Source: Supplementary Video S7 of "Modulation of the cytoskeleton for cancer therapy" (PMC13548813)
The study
The author develops computer vision software that detects and tracks fluorescent features in live-cell movies of the cytoskeleton, to measure its dynamics and the effects of drugs on them.

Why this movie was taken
It illustrates the speckle detection step. In fluorescent speckle microscopy only a small fraction of tubulin or actin subunits is labelled, so chance clusters of fluorophores appear as dots (speckles) that mark the polymer. Two panels show the same field: left, apparently the fluorescence image with the background masked to black; right, apparently the difference-of-Gaussians filtered image, in which the confirmed speckles appear as bright spots. The text says frames were registered by cross-correlation to correct translation. There is no caption: the specimen, labelled protein, treatment, frame interval and scale are not stated. The oval region may be a mitotic spindle, but the text does not identify it. 67 frames; no clock or scale bar.

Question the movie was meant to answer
Where are speckles detected in each frame, and how do their positions, number and brightness behave over time?

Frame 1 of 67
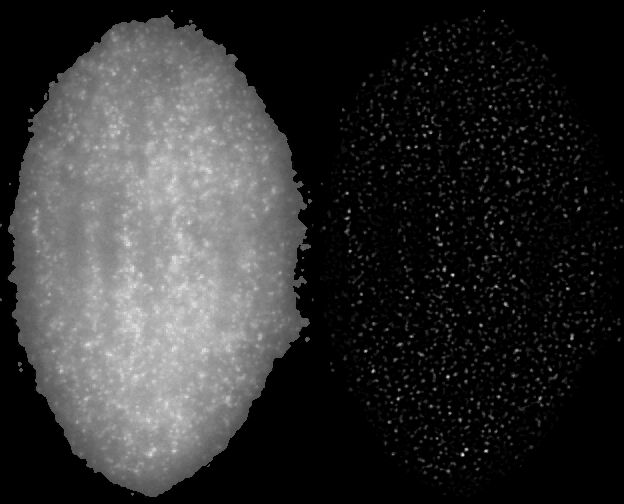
This polymer array is probably a bipolar mitotic spindle built from sparsely labelled tubulin, although the source names neither the specimen nor the protein. It tapers toward two ends, as a spindle does toward its poles, and brighter columns run along its long axis through the middle, as bundled microtubules would. The darker gaps between those columns may be where chromosomes exclude polymer, but no DNA marker confirms this.

In spindles studied elsewhere, microtubules overlap in antiparallel arrays. Kinesin-5 slides them apart, and subunits are lost near the poles while new ones are added elsewhere, so the lattice flows poleward while the spindle keeps its length. Individual microtubules also turn over within tens of seconds by dynamic instability. A speckle is a chance cluster of labelled subunits fixed in the lattice: its movement would report transport of polymer, its appearance assembly, and its loss disassembly.

At this moment the array is fully assembled, with speckles detected from end to end and across its width, so polymer fills the whole body rather than only the poles or midzone. The smooth haze beneath them probably combines unresolved, out-of-focus polymer with free subunits. One frame cannot show flow or turnover, and the ragged edge follows the mask rather than microtubule ends.

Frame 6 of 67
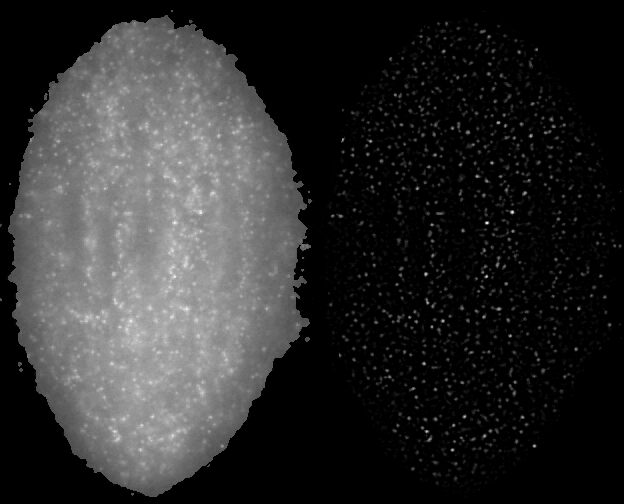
Polymer in the two halves of the array flows toward opposite ends, as in a bipolar spindle whose microtubules slide poleward. In every step from frame 1 to frame 6 the speckles of the upper half shift toward the upper end relative to those of the lower half, and the gap between the halves' patterns grows by about 1.3% of the array's length per frame. Movement of the whole image cannot widen that gap. In Xenopus egg-extract spindles, kinesin-5 drives this transport (PMC5814149), so it is the likeliest motor here, but nothing in the movie reports it.

The labelled polymer also turns over while it moves. Allowing for the flow, a little under half of the bright upper-half speckles reappear from one frame to the next, and after five frames the pattern is almost unrecognisable. Probably microtubules shorten and regrow while bundling holds the columns and dark gaps in place, although blinking and small focus changes also remove speckles. The image alignment adds shifts as large as the flow, so one half can seem still while the other moves twice as far. The outline is a fixed mask, so its constancy does not show that length is steady.

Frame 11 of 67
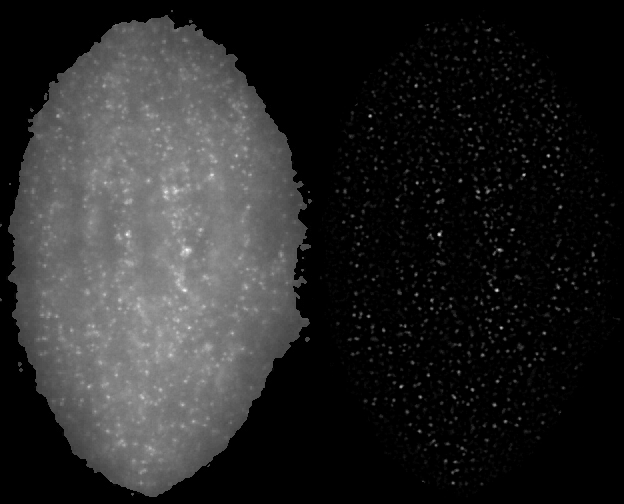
Poleward flow continues in both halves of the array, and it meets in the middle, where polymer moving each way shares the same region. From frame 6 to 11 the upper and lower patterns keep separating by about 1.2% of the array's length in every frame. Inside the central bundle, just below the middle, speckles around the bright cluster creep toward the upper end. In the narrower column beside it some speckles move toward the upper end while another moves toward the lower, so groups there can look stationary although their polymer is not.

That mixture suits an overlap of antiparallel microtubules. Bright clusters at such a site need not be long-lived kinetochore bundles: several labelled microtubules passing through a thick bundle would also keep it bright. Elsewhere the flow is cleaner, with most trackable speckles near either end heading toward that end.

The array is dimmer in frame 11, but its surroundings dim by the same fraction in the unmasked version of this recording, so illumination or display scaling is responsible and not depolymerisation. Detected speckles still span the body.

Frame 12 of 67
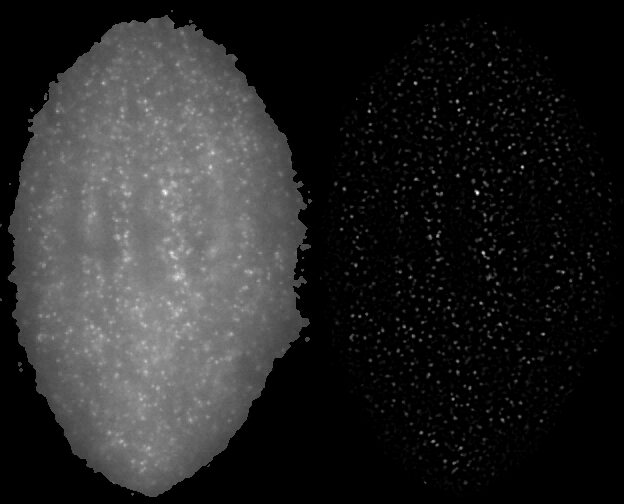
One bright cluster in the central bundle is lost or rearranged while the array as a whole keeps flowing as before. Between frames 11 and 12 the halves move apart by another 1.2% of the array's length, bright speckles reappear at the usual rate, and the columns keep their spacing, so this is a local change and not a general turnover event. The cluster followed from about frame 8 is no longer recognisable at its position, while a speckle farther up the same column becomes one of the brightest in the array.

The cluster lies near the middle, where speckles move both ways. Its labelled microtubules may therefore have been carried apart as well as shortened, and the movie cannot separate the two in one step. The alignment shifts the field in this frame so that the lower half hardly appears to move while the upper half covers the whole distance. The apparent stillness of the pair in the neighbouring column is therefore no evidence against flow.

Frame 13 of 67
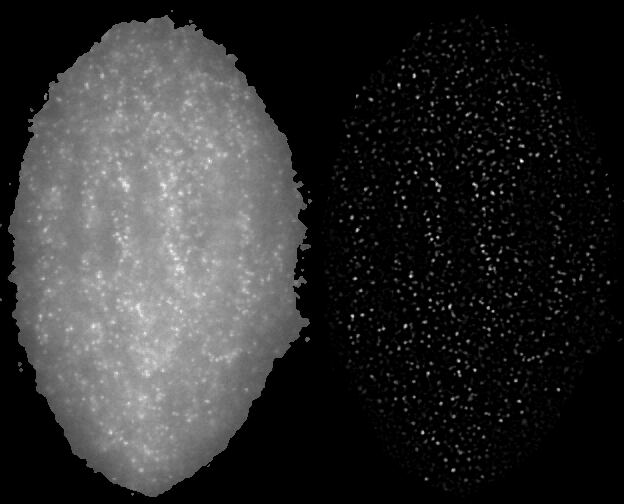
Upper-half polymer moves toward the upper end again, as half of a two-way flow and not a drift of one bundle. Between frames 12 and 13 the upper pattern shifts strongly while the lower pattern seems almost still, yet the separation between them grows by the same 1.2% of the array's length as in earlier steps. The whole field has been displaced toward the upper end by the alignment, which exaggerates the upper movement and hides the lower one. That explains why speckles in and beside the brightest bundle appear to slide together while the pair in the neighbouring column stays nearly in place. Antiparallel sliding, for example by kinesin-5, remains the likeliest source.

Higher in the neighbouring column, a group of faint speckles becomes a bright cluster. New labelled polymer may have joined the bundle, or existing microtubules may have come together or into focus.

The array brightens in frame 13, and its surroundings brighten by the same fraction in the unmasked recording, so this is illumination or display scaling and not assembly.

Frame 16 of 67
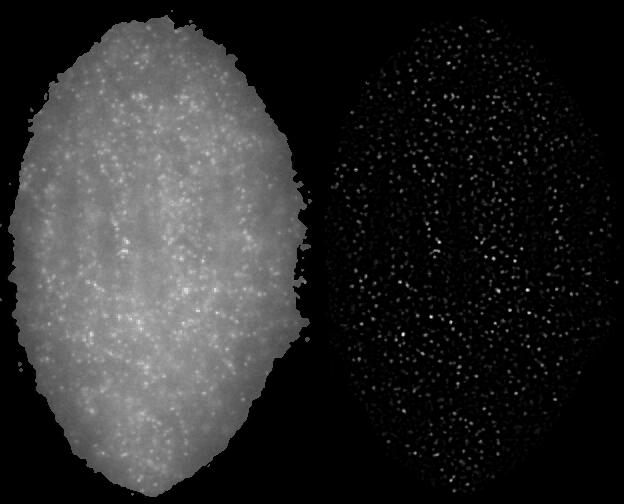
The two-way poleward flow carries on while the central columns are remodelled. Over frames 13 to 16 the halves separate by about 1.2% of the array's length in every step. Because the alignment alternately follows the upper and lower half, first one and then the other seems to stop, but neither does. The upward movement at frame 13 therefore persists in the upper half, matched by downward movement in the lower.

The clump just below the middle of the central bundle cannot be followed securely after frame 14, and by frame 16 that column is a broader, fainter scatter. Some of its speckles were moving toward opposite ends over frames 11 to 14, so sliding would pull such a clump apart even without disassembly. In the narrower column beside it, a group holds its region and is bright in frame 16. From frame 15 at least one of its speckles moves toward the lower end, so polymer is passing through the site and is probably replaced there.

Speckles still fill the body, which favours local remodelling over collapse. Slightly lower speckle contrast in frame 16 could exaggerate the scattering.

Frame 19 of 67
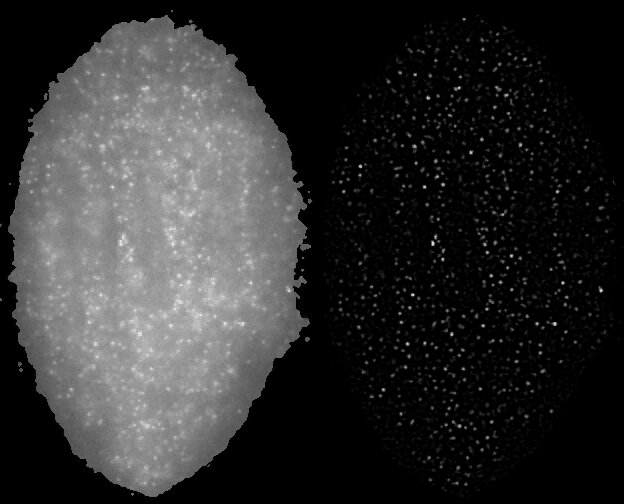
Microtubules moving in opposite directions part from the bright groups at the middle of the array. In the narrower column beside the central bundle, one speckle moves toward the upper end and another toward the lower end from frame 17 onward. They lie on almost the same axial line and separate by about as much each frame as the two halves of the array do. The bright group there keeps its site because polymer leaves it both ways and, presumably, new labelled polymer appears in it. That is what an overlap zone with growing plus ends would look like, although no end marker confirms it.

The central bundle regains its column: speckles line up along the axis by frame 17, and a compact group stands out just below the middle in frames 18 and 19. Its speckles also move both ways. On the lower flank, several speckles continue toward the lower end. Across the array, the halves separate by a little over 1% of its length in each step, so poleward flow is steady.

The dark gap between the two columns is clear in frame 19. It is one of several narrow gaps near the middle, as if chromosomes excluded polymer there.

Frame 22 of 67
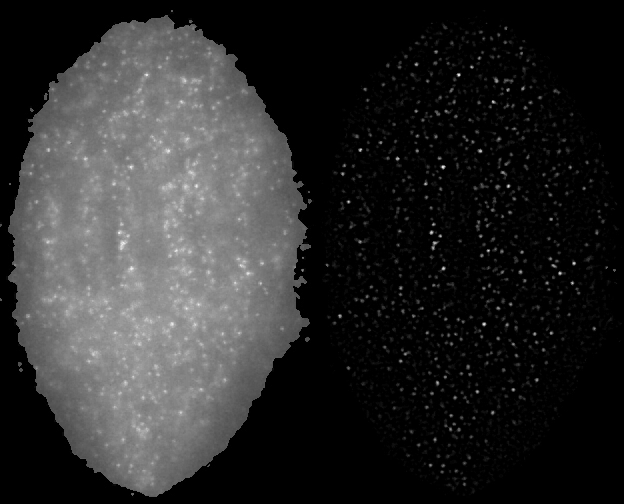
Polymer on the lower flank is carried poleward as part of the flow of the whole lower half. One bright speckle there moves toward the lower end by a similar amount each frame through frame 22, slightly inward, as microtubules converging on a pole would run, and neighbouring speckles do the same. The upper half moves the other way, and the halves separate by 1.2 to 1.5% of the array's length per frame.

The two directions overlap well beyond the middle. On the same flank a speckle at a similar level moves slowly toward the upper end from frame 20. Opposing movement side by side suits interpenetrating antiparallel microtubules and cannot be a simple shift of the image.

In the narrower column beside the central gap, a compact bright group keeps roughly its place over frames 19 to 22 while its pattern changes every frame. Several of its speckles move toward the lower end and another toward the upper, so the site holds microtubules in transit and not a static clump. The broad central bundle also carries speckles both ways.

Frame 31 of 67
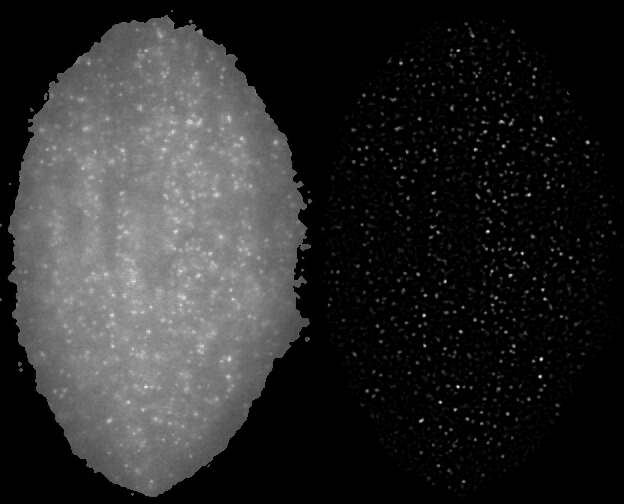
Polymer leaves the middle of the array poleward while the columns keep their places, as expected if bundles are fed near the equator and drained toward the ends. In every step from frame 22 to 31 the halves separate by 1.1 to 1.4% of the array's length. The compact group just below the middle lengthens into a loose chain by frame 25, and over frames 27 to 29 its bright part lies nearer the lower end. Its speckles were moving that way from about frame 19, so poleward transport is the likeliest cause, with turnover thinning what remains by frame 31.

Speckles moving in opposite directions share single columns. In the column beside the central gap, one pair passes through each other around frames 23 to 25 and another pair moves apart over frames 28 to 31. Microtubules of both polarities must therefore run side by side there.

The parallel columns are clearest around frames 25 to 27 and then hold fewer bright speckles by frame 31, which could be turnover or focus. The narrow dark gaps persist, so their cause outlasts individual speckles; excluded polymer around chromosomes fits.

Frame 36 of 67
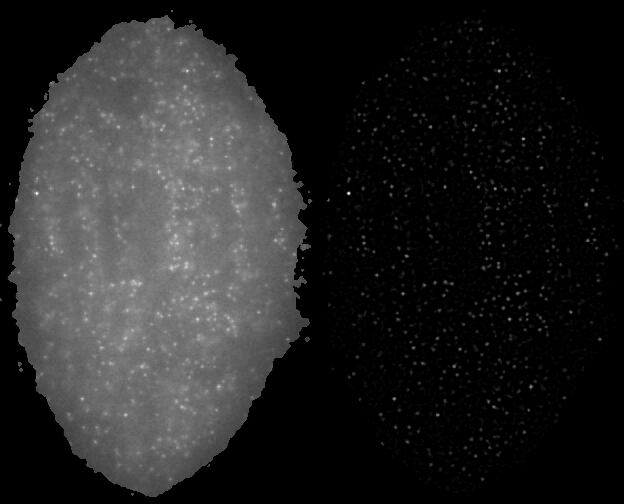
Poleward flow continues beneath a columnar pattern that is clear again. From frame 34 speckles line up along the central bundle, and by frames 35 and 36 other strings follow the axis on both flanks, although a return to focus would look similar to regrowth. In each step the halves separate by 1.2 to 1.5% of the array's length.

Beside the central bundle a long pocket holds only one or two speckles at a time, against nearly twenty in a similar width and length of the bundle. It has been sparse since about frame 10, so frames 34 to 36 make it easier to see but do not create it. Other narrow gaps lie at the same level across the array, an arrangement that suits chromosomes at a spindle's equator, though no DNA marker shows them.

At the pocket's lower edge a short row of speckles moves slowly toward the lower end through frames 34 to 36, as lower-half polymer should. In the central bundle beside the pocket, speckles move apart in both directions.

The dimming in frame 36 is nearly matched by the surroundings in the unmasked recording, so it does not indicate disassembly.

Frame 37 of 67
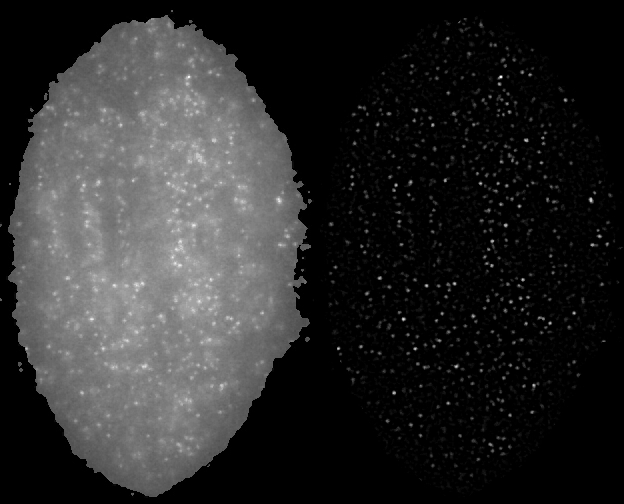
Labelled polymer keeps moving away from the middle in both directions. On the far flank a bright speckle above the midline shifts toward the upper end while a small group just below it shifts toward the lower end. At the pocket, an isolated speckle above moves up and the row at the lower edge moves down. The halves as a whole separate by about 1.3% of the array's length in this step, as in earlier ones, so this is one more step of a sustained bipolar flow. The whole field also shifts sideways, which is residual image movement and not transport. A lower-half speckle whose best match lies upward is no contradiction, because some microtubules of the opposite polarity reach across the middle.

On the pocket's other side, the neighbouring column sharpens and a fine string of speckles extends farther up, leaving a narrow dark gap between them. Microtubules have probably grown or come into focus there. The array recovers its brightness together with its surroundings, so the dimming in frame 36 was not disassembly.

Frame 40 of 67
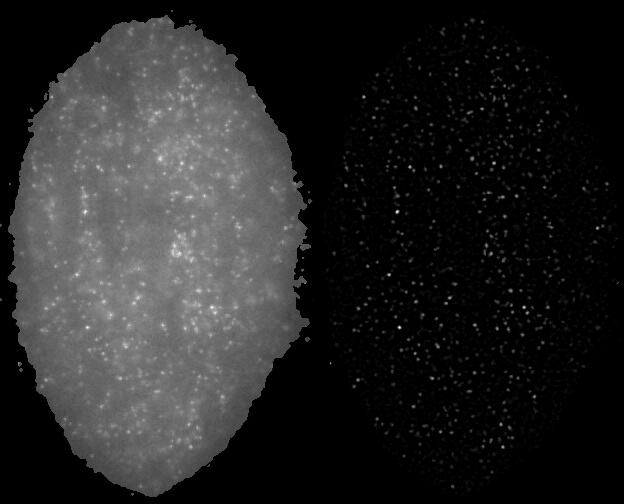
Microtubules of the two half-spindles slide apart toward opposite poles, and the central bundle shows where they part. Near the middle of that bundle, from frame 36 to 39, one speckle moves toward the upper end while another on almost the same axial line moves toward the lower. Their separation grows by about as much each frame as that between the array's halves, 1.2 to 1.5% of its length. The compact group there keeps its place because polymer leaves it both ways.

The same pattern holds elsewhere. In the column beside the pocket a bright speckle moves steadily toward the upper end, as do speckles above the pocket and on the far flank, while speckles low in the array move down. Translation cannot explain a growing separation, and the columns keep their sideways spacing, so magnification is unlikely. Kinesin-5 is a likely driver from work in egg-extract spindles (PMC2592692), but it is not reported here.

The flow does not by itself lengthen the array: in the unmasked recording its length has changed by only a few per cent so far. Polymer is presumably lost toward the poles and added nearer the middle. The dimming in frame 40 is shared with the surroundings and need not mean disassembly.

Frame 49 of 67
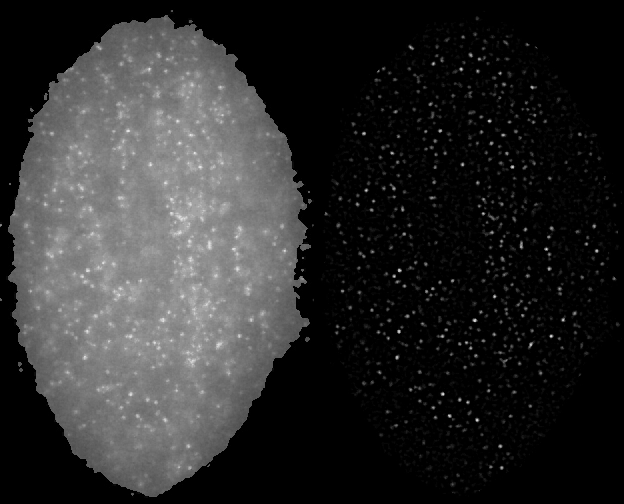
Poleward flow continues at every step from frame 40 to 49, at 1.2 to 1.6% of the array's length. The last step, frame 48 to 49, is larger at about 2%, probably because the interval was longer. Beside the pocket, two speckles in one column move toward opposite ends over frames 42 to 46, and polymer in the upper half of the central bundle moves up while a speckle lower in it moves down. Nine frames replace most speckles, so few can be followed throughout, but the direction never reverses.

A fine string of speckles beside the pocket is easily seen from about frame 45 to 49. It lies where a narrow column has run since the start of the movie, and the speckles at that site are no more numerous than a few frames earlier. It is therefore probably the remnant of an old column, not a new bundle. The pocket between this string and the central bundle stays nearly empty, so whatever excludes polymer is still there.

The central bundle's compact group loosens after frame 41. By frames 45 to 49 its speckles form a longer column reaching into the lower half, as continued sliding and exchange would produce.

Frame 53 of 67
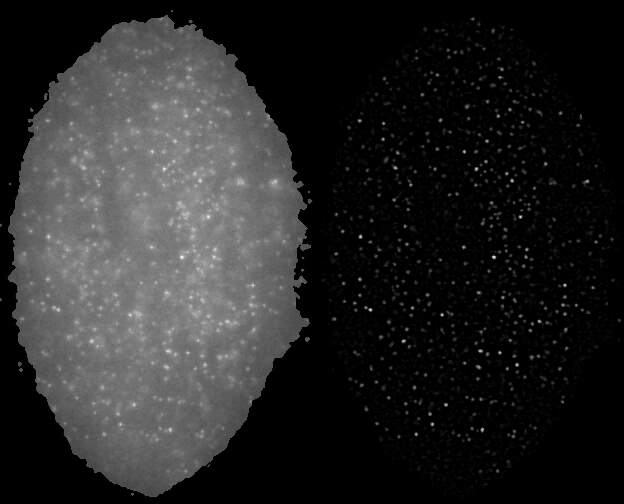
The narrow string beside the pocket thins out while poleward flow continues around it. Its site holds about five speckles around frames 49 to 51 and only one or two by frames 52 and 53. The last of its microtubules there have probably depolymerised or drifted out of focus. The pocket outlasts them, which fits exclusion by something that persists longer than individual microtubules.

Between the pocket and the central bundle, an isolated bright speckle moves toward the upper end from frame 50 to 53. Its steps look uneven only because the alignment shifts the whole field; relative to the array's midpoint it advances by nearly the same amount each frame. On the opposite flank a speckle shifts toward the lower end. Over the interval the halves separate by 1.4 to 1.6% of the array's length in each step, so these are examples of a general bipolar flow.

The central bundle's cluster nearer the middle holds its site while its pattern changes, as expected where polymer passes both ways. The lower brightness in frame 53 is not matched in the unmasked recording, so it probably comes from display scaling and says nothing about disassembly.

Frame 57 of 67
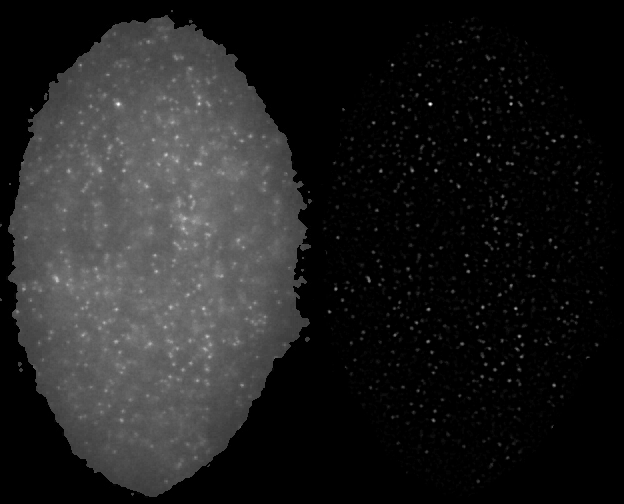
Microtubules continue to slide apart between the pocket and the central bundle, as they do across the whole array. Speckles beside the upper pocket move toward the upper end. Others nearer the middle, on almost the same axial line, move toward the lower end, and the gap between them grows in every frame. Their separation increases by about as much as the array's halves separate, 1.5 to 1.7% of its length per frame and slightly more than early in the movie. Either the sliding is faster or the frames are slightly farther apart. Much of the field jumps toward the upper end at frame 55 through misalignment, but this cannot change the spacing.

The central bundle holds its place because it contains both directions. Over frames 52 to 56 a speckle above the middle moves down through it as others move up. Its speckles form a column in frame 56 and a looser cluster in frame 57, as expected where oppositely moving or exchanging microtubules overlap.

The inner pocket stays sparse. The array dims in frame 57 together with its surroundings in the unmasked recording, so illumination or display scaling is responsible and not loss of polymer.

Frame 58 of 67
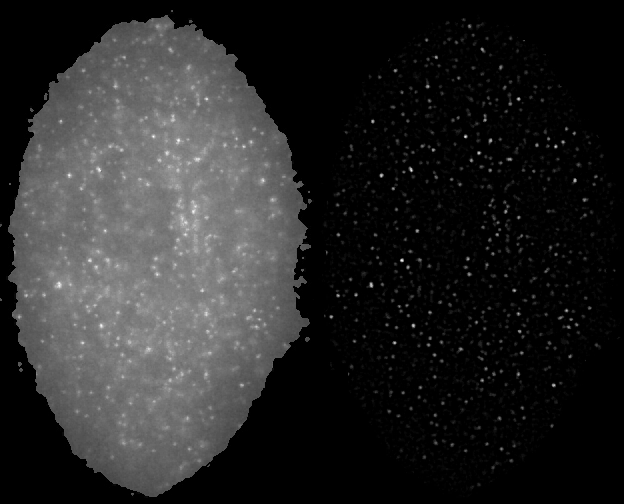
Antiparallel sliding continues for another step, across the array as well as between the pocket and the central bundle. The speckle pair beside the upper pocket moves slightly toward the upper end and the pair near the middle toward the lower end, so their gap widens again, while the halves separate by about 1.4% of the array's length. Speckles on the lower flank also move downward. A few speckles in the upper half move downward too, including one on the far flank. This shows that some polymer of the opposite polarity reaches well past the middle.

The central bundle holds its place while its loose cluster becomes two narrow, parallel strings along the axis, with a faint streak extending lower. Its microtubules have probably rearranged into separate bundles, or a slight focus change has resolved existing ones.

Exchange is also local: the brightest speckle in the upper neighbouring column has no clear match, probably through polymer loss, and bright speckles low in the array fade. The array's brightness recovers together with its surroundings, so that rise is not assembly. The pocket still contains few speckles.

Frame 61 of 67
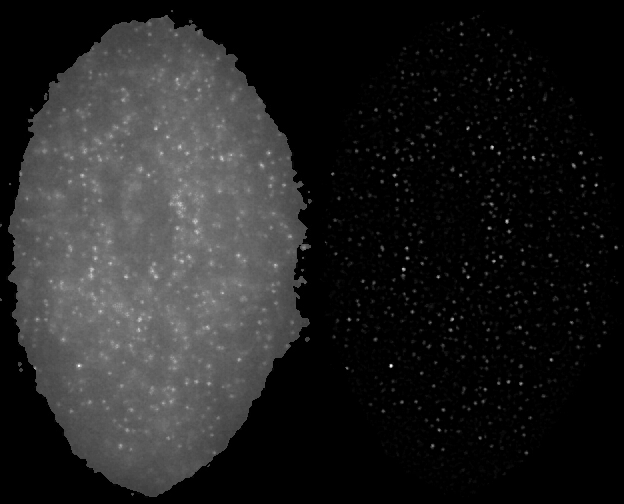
Antiparallel sliding continues through every step, at 1.2 to 1.6% of the array's length per frame. A bright speckle on the upper flank beyond the central bundle moves toward the upper end, while a small trio at the pocket's lower edge ends slightly nearer the lower end. Their separation grows in each step from frame 58 to 61, as do the positions of the two halves as a whole, even though the alignment drops much of the field in frame 59 and lifts it in frame 60.

The central bundle's strings regroup. Between frames 60 and 61 its upper cluster moves up as the neighbouring pair moves slightly down, consistent with oppositely moving microtubules sharing one bundle. In the column on the pocket's other side, polymer near the middle moves upward from frame 59 while speckles lower down move toward the lower end.

The bright lower-flank group is nearly lost by frame 61, probably by disassembly or defocus. The pocket stays sparse, but a faint axial haze suggests polymer outside the focal plane. An unusually bright spot low on that flank appears only in frame 61, so it cannot yet be read as assembly.

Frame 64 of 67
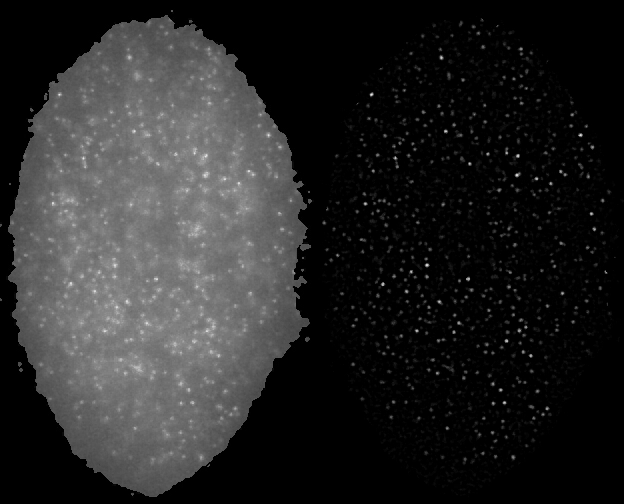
The array jumps farther between frames 63 and 64 than in any earlier step, probably because part of its normal flow went unrecorded. Up to frame 63 sliding is regular: the halves separate by about 1.6% of the array's length per frame, and speckles below the middle move toward the lower end. At frame 64 the best match between the halves shows about twice that separation, as if at least one interval were missing. Only about a tenth to a sixth of bright speckles reappear in place, against about a quarter to a third or more in other late steps.

A gap in time would let ordinary turnover replace most speckles. The match is still poorer than flow over two normal frames would give, and the column pattern changes too, so a longer gap or a small change of focal level is also likely. The speckles are as sharp as before, and the array's outline stays in place, so gross defocus or collapse is excluded. Polymer haze partly fills the pocket in frame 64, and speckles are dense in the lower half. The exceptionally bright spot low on the flank is gone by frame 62, so it did not mark lasting assembly.

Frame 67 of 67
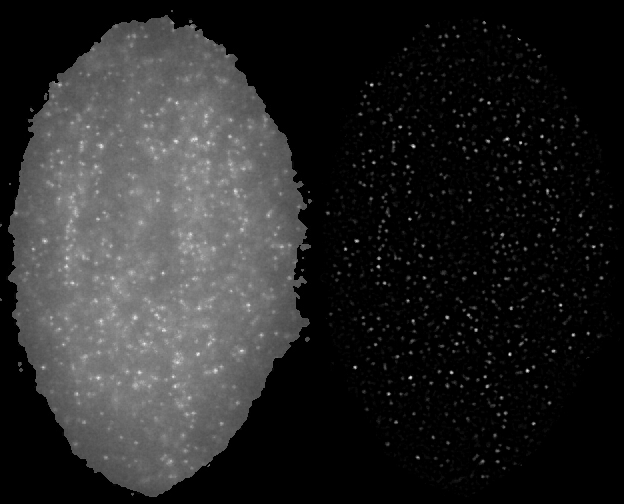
Poleward flow is visible again after the jump at frame 64, so the array is still sliding its polymer toward both ends at the close. Several speckles in the lower half move toward the lower end in each frame from 64 to 67, and polymer near the upper end moves toward that end once the shift of the whole field is allowed for. The halves separate by about 1.6% of the array's length in the first and last of these steps, and by about 2.2% in the middle one, where the interval was probably longer. The irregular clump low in the array moves with the lower-half flow, so its shift is poleward transport and not only image movement.

Speckles gather loosely along the central bundle, and by frame 67 a fine string follows the long axis on the flank across the pocket. Microtubule growth, bundling or better focus could each have made it. The column pattern does not return to that of frame 63, so frame 64 left a lasting rearrangement or a different focal level. Only a narrow strip next to the central bundle remains clearly sparse; the wider pocket holds more speckles than around frame 50.

Overall, the array keeps its form while its polymer flows poleward and is continually replaced.

